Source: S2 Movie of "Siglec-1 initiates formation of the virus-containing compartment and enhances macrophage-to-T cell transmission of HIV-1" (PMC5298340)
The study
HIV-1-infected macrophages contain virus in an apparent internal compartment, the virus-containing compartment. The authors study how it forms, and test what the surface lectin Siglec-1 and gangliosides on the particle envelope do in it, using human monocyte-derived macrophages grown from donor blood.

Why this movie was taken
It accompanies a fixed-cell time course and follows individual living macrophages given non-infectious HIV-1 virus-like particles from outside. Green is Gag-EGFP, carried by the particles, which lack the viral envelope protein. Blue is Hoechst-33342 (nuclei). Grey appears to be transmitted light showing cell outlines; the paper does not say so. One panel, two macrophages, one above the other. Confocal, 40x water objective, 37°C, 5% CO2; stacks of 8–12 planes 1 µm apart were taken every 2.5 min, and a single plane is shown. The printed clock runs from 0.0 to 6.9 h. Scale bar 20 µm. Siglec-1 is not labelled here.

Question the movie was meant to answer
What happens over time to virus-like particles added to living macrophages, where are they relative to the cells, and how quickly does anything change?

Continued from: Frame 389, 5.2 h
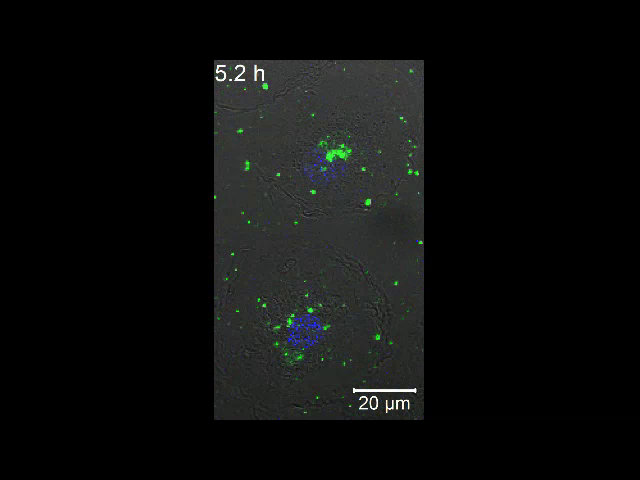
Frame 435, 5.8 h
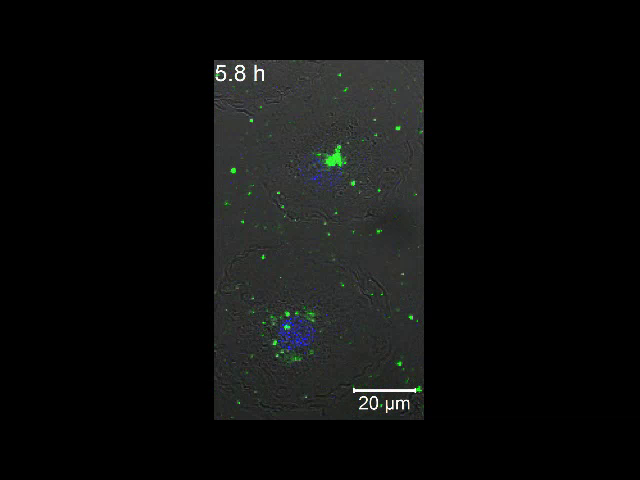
The upper macrophage consolidates its Gag-EGFP into a denser single pool. At 5.3–5.4 h the core is still two lobes with a dotted fringe, but from 5.5 to 5.8 h the gaps fill and most fringe dots disappear, leaving a nearly solid mass about 7 µm across with a short projection away from the nucleus. Smaller carriers probably join the main cluster, by endosome docking or fusion or by merging of connected membrane pockets. Signal saturation and a shift in the optical plane could exaggerate the solidity, and whether the pool opens to the surface remains unseen.

The lower macrophage comes closer to gathering. Its foci line up along the nuclear rim facing its neighbour by 5.5–5.6 h, forming an arc of clumps. By 5.8 h the arc has lost about half its signal in this plane, but its dots can still be traced along the rim, and one focus lies over the nucleus. A loss within minutes, with the pattern kept, suggests movement partly out of the plane more than release or degradation. The opposite group persists, so Gag still surrounds this nucleus in separate sites.

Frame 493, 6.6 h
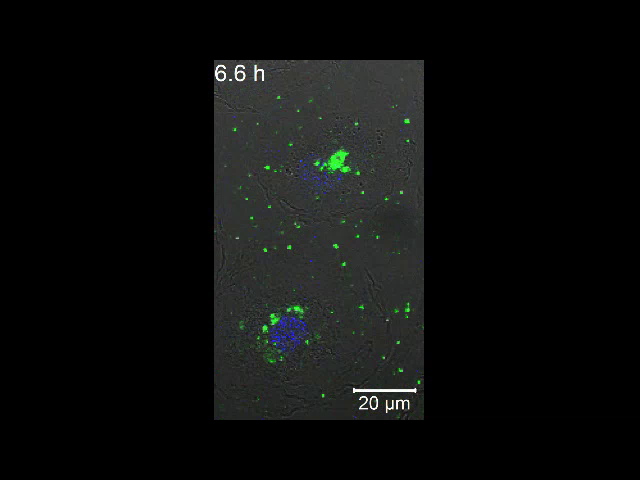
The upper macrophage enlarges its dense Gag-EGFP pool, apparently in pieces. The short projection is gone by 6.1 h. Bright satellites lie either side of the mass at 6.2 h, the core loosens into two lobes at 6.3 h, and these close up by 6.4 h as satellites come to abut the mass. The continuous mass grows from about 25 to 35 µm², so material is being added as well as rearranged, though its tilt in this plane may contribute. A small dark gap opens inside it from about 6.5 h; it could be a lumen or a space between packed endosomes, and it argues against a uniformly solid mass.

The lower macrophage now gathers its Gag more convincingly. Its arc along the rim facing its neighbour is fuller again by 5.9–6.0 h, which supports a temporary loss from the plane. By 6.6 h the many dots have become a few clumps 2–4 µm wide, probably docked or fused endosomes. The hazy opposite group stays separate.

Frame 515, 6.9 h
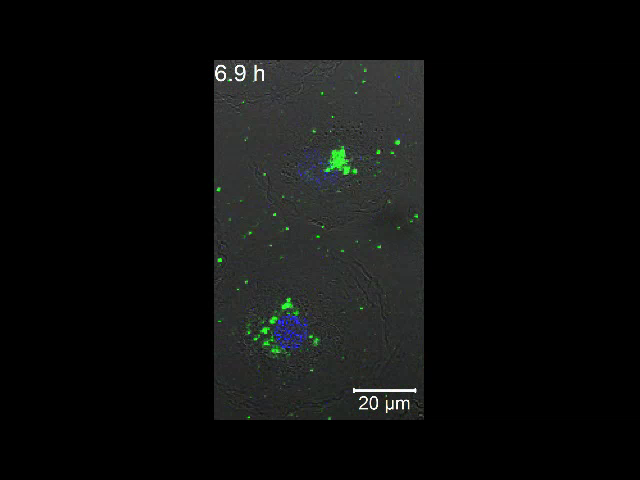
The upper macrophage ends the movie still holding its compact perinuclear Gag-EGFP pool, now with nearby carriers packed against it. The dots strung over its nucleus at 6.6 h shorten toward the mass and abut it by 6.9 h, probably as endosomes dock. The dark gap stays inside the mass until about 6.7 h, some 15 min in all, and is gone by 6.8 h. It was carried along with the pool, so it was probably a real lumen or a space between packed membranes that closed or left the plane.

The lower macrophage keeps several separate clumps around its nucleus. The clump facing its neighbour ends about 3 µm off the rim. The hazy opposite group briefly looks ring-like at 6.8 h, perhaps Gag lining a vesicle, then sharpens into bright clumps. Dots also recur on the remaining flank.

Particles still drift outside, so supply is not exhausted. Over 6.9 h, externally supplied particles lacking envelope protein are enough for one cell to build one dense pool and for its neighbour to collect a store about 70% as bright in this plane, spread over several sites. Siglec-1's role and whether either store opens to the surface remain untested here.

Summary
The macrophages collect Gag-EGFP particles from the medium and concentrate them beside their nuclei, probably by surface binding, uptake into membrane carriers and transport toward the cell centre. At 0.0 h, Gag lies in scattered puncta, mostly outside the cells. During the first hour, a few dots begin to stay with the upper nucleus while most others drift. By 1.4 h, two retained foci join at that nuclear rim, and from 2.0 to 2.5 h a dot from the indentation side travels around the nucleus and pairs with them. Separate perinuclear groups approach each other around 4.3 h and form a dense cluster by 5.0 h. This cluster rearranges and keeps growing: its Gag signal nearly doubles by the end, when it is a mass about 8–9 µm across with abutting satellites. The lower macrophage holds a Gag dot beside its nucleus at 1.1–1.4 h and retains clumps more steadily from about 2.2 h. It ends with several clumps around its nucleus, not one pool. Both cells remodel their margins throughout. Because the particles are non-infectious, the pools most likely come from delivered particles, without new Gag synthesis.

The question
The movie answers this partly. Delivered particles change from dispersed puncta (0.0 and 0.7 h) to a few retained perinuclear foci (1.4 h), larger groups (4.3 h) and conspicuous stores in both cells (6.9 h). Retention starts within about an hour, and dense accumulation takes about 5 h in the upper macrophage. The pace differs between cells: in the companion movie, another macrophage already has large perinuclear stores by about 2.7 h, which later form a crescent. Particles are still outside at the end. The perinuclear location is clear in this plane, but true internalisation, a sealed or surface-connected compartment, and any role for Siglec-1 or gangliosides are not shown. One plane and two cells also prevent reliable uptake rates, since material can move in and out of focus.

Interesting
1. Neighbouring macrophages differ more in how they arrange Gag than in how much they hold: the upper makes one main pool, the lower several clumps, with about 70% of the upper cell's signal in this plane at 5.0 h and at the end. Saturation in the upper pool hides some of the gap. They may differ in trafficking, differentiation or Siglec-1 level. The difference in arrangement is clear, but the cause is a guess. Full-stack Gag measurements in many cells, followed by Siglec-1 staining, would test this.

2. The upper pool grows by joining foci that can separate again (paired by 2.5 h, compact at 2.9 h, apart at 3.0–3.1 h). The arriving focus is briefly streak-like and moves at only about 0.5 µm per minute. In other macrophages, such particles are taken up in CD98- and Siglec-1-rich tubules that move inward and coalesce beside the nucleus by 2–6 h (PMC11925468), so linked tubules are as plausible here as docked endosomes. I am moderately sure of the joining, less of the mechanism. Labelled CD98, tubulin and endosomes, dynein inhibition, correlative electron microscopy and a membrane-impermeant surface dye would separate these.

3. Vigorous ruffling produces no lasting Gag accumulation at the folds, so capture may depend more on receptors than on bulk fluid uptake. My confidence is low, because small entry events could be missed. Siglec-1 blockade and macropinocytosis inhibition, with fluid-phase dextran, would compare these routes.

